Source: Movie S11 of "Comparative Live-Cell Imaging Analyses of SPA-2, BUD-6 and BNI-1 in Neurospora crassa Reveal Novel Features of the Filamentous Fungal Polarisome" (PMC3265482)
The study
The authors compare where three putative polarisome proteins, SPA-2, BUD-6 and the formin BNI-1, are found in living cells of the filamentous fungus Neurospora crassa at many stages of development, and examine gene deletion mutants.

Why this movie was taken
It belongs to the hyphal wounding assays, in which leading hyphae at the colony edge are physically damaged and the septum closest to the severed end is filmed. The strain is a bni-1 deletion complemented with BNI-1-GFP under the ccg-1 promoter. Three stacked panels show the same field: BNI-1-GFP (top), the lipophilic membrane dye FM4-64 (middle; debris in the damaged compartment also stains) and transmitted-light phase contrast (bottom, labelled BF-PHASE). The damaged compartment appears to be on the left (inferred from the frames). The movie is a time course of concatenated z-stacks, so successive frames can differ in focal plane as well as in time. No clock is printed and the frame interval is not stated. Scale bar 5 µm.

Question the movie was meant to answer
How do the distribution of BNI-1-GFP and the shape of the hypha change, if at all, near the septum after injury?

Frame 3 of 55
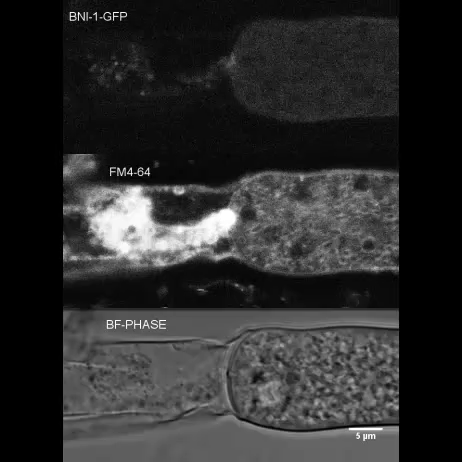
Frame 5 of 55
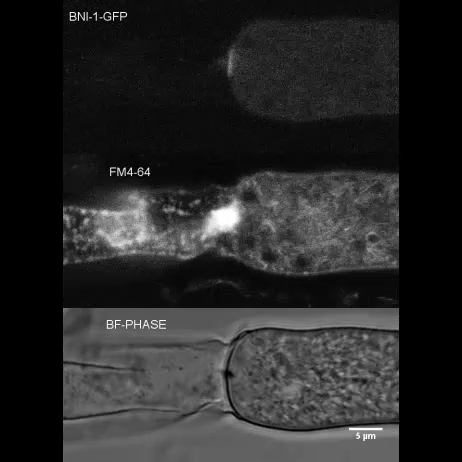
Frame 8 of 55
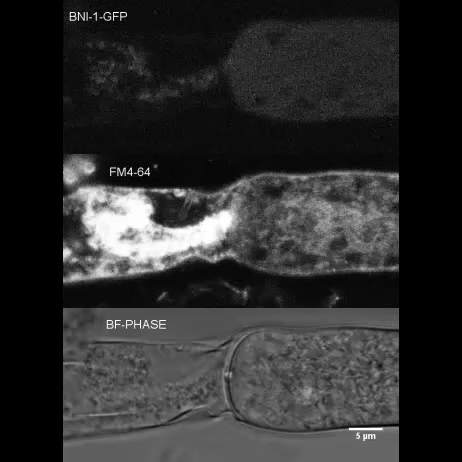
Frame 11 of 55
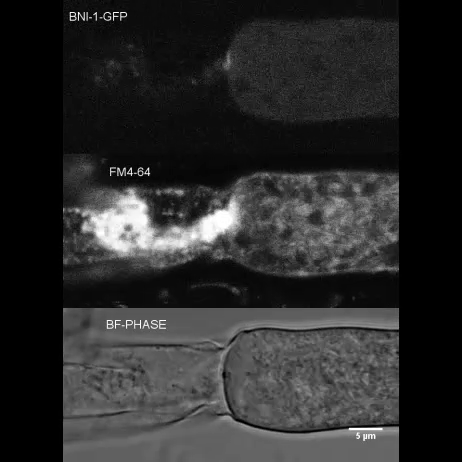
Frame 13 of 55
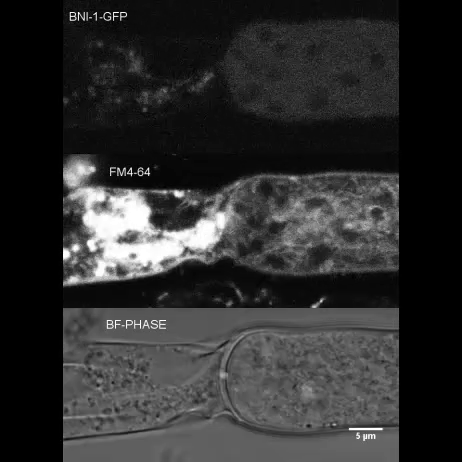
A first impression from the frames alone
A small BNI-1 patch marks the septal crest well before the outgrowth emerges from the same place. Seen: a short BNI-1-GFP band sits on the central septum in the first pass (clear at 5 and 7) and returns at 10-11 and 17, while the septum is still smoothly bowed. The front becomes conical by 17-20, and the BNI-1-filled bulge emerges at 23-24 centred on nearly the same point. Known: formins nucleate actin for polarised secretion, and BNI-1 is reported to leave undamaged septa after completion. Inference: a plugged septum may acquire a polarity site before its wall yields, so the future tip is chosen early. Its arrival was not filmed and bright FM4-64 debris touches it, so a remnant of septum building or bleed-through is still possible.

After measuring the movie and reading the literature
Growth protein marks plugged wall before regrowth
In one filmed fungal thread, the growth-organising protein BNI-1 was already gathered at the plugged hole of the cross-wall nearest the cut, and the new tip later pushed out from that spot, as the authors themselves report and show.

First, what could not be tested: the septum was not shown before wounding, there is no dye-only control, and only one BNI-1 septum was filmed. So arrival after the wound and any causal role are inferred.

When a Neurospora hypha is cut, a Woronin body plugs the nearest septal pore and a new tip soon grows into the dead compartment. The first reader noticed the formin BNI-1 on the septum before the tip appears, where it will appear. In this one hypha (1 of 1) that is correct, and the authors report it.

The patch is real. It reaches 4.2-4.3 times the cytoplasmic level in frames 4-7 and 4.5 times in frame 12, against 1.4-1.5 for the brightest cytoplasmic spot. It lies over the dark plug. Its projected length falls from 4.2 to 3.7 to 2.6 µm and it dims in the third pass, though one pair of planes goes the other way and the third pass is thinly sampled. The bulge emerges with its midline within about 0.5 µm of the patch, with little drift. The BNI-1 spot on the young bulge is already 0.6-0.9 µm lower and the tip then veers, so the patch marks the exit but not the later direction. The apparent loss and return is focus: published projections show the patch at 0, 4 and 8 minutes.

Dye bleed-through is unlikely, because saturated dye averages less than one cytoplasmic unit in the GFP channel, although clipping limits this and one frame correlates strongly at 0.92. A septation remnant is harder to dismiss: a finishing formin ring covers a similar inner third, and shrinking and dimming would fit decay. Against it, the one marked old septum lacks BNI-1, the patch is brighter than any sampled plane of the new septum, and SPA-2, said to take no part in septation, makes a plug spot before regrowth in Movie S7. BUD-6 does so in Movie S5; Movie S6 starts too late. That is 2 of 3 movies, with related proteins. Whether BNI-1 chooses the exit cannot be told, since pore, plug and septum centre coincide.

The paper states that BNI-1 gathers around the plug about two minutes after injury, then focuses on a smaller area 'from which a new hyphal tip repolarized'. Figure 13A shows it, and the legend, Discussion and Figure 15E repeat it. Only my measurements are additional, so the finding scores low.

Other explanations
1. Remnant of septum building, about 0.13. For: no pre-wound image; the final formin ring in normal septation covers the innermost third of the plate (PMC4011870), and 4.2 µm on 11-15 µm is a similar fraction; the patch shrinks and finally dims, as a decaying remnant might; BNI-1 can persist up to about an hour. Against: the marked old septum lacks BNI-1; the patch (4.3-4.5x) exceeds the brightest sampled plane of the new septum in the same cell (3.35x, a check, though planes are not matched); SPA-2 behaves likewise.
2. FM4-64 bleed-through or debris autofluorescence, about 0.03. For: both dyes excited at 488 nm; patch and dye touch; front-profile GFP/FM correlation 0.92 in frame 17, 0.43 in frame 7 and 0.47 in frame 19; debris specks reach 2-2.7x, once 3.4x. Against: saturated FM4-64 pixels average only 0.6-0.9x cytoplasm in GFP, though clipping hides their true level; correlation is -0.14 to 0.27 in frames 3, 4, 5, 9, 11, 12; the dye blob lies mostly outside the narrow patch.
3. Passive trapping at the plug, about 0.04: not excluded for arrival; does not predict relocation to the moving tip.

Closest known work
Nearest: PMC3265482 (source, opened), the same finding in the same hypha with times. Left as new: only the offset and size measurements.
PMC4011870 (opened, keyword passages): BNI-1-GFP ring on the inner third of forming septa, then lost; same protein and place, no wounding regrowth in passages read.
PMC10023807 (opened, keyword passages): wound-induced pore plugging proteins in Aspergillus oryzae; no formin patch or regrowth site in passages read.
PMC5745230, PMC5656841 (search abstracts only, not opened): Woronin-body sealing.

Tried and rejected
Contour-profile code failed; its rerun gave unreliable widths because the contour jumped into debris, so thresholded patch size was used. S5 outgrowth outline and S5/S7 wall rows hit the box edges and are unusable. My earlier statement that the patch narrows without dimming was wrong: it dims in pass 3. Loss and return: rejected as focus. Bleed-through: rejected. Remnant: weakened, not excluded. S6: starts too late.

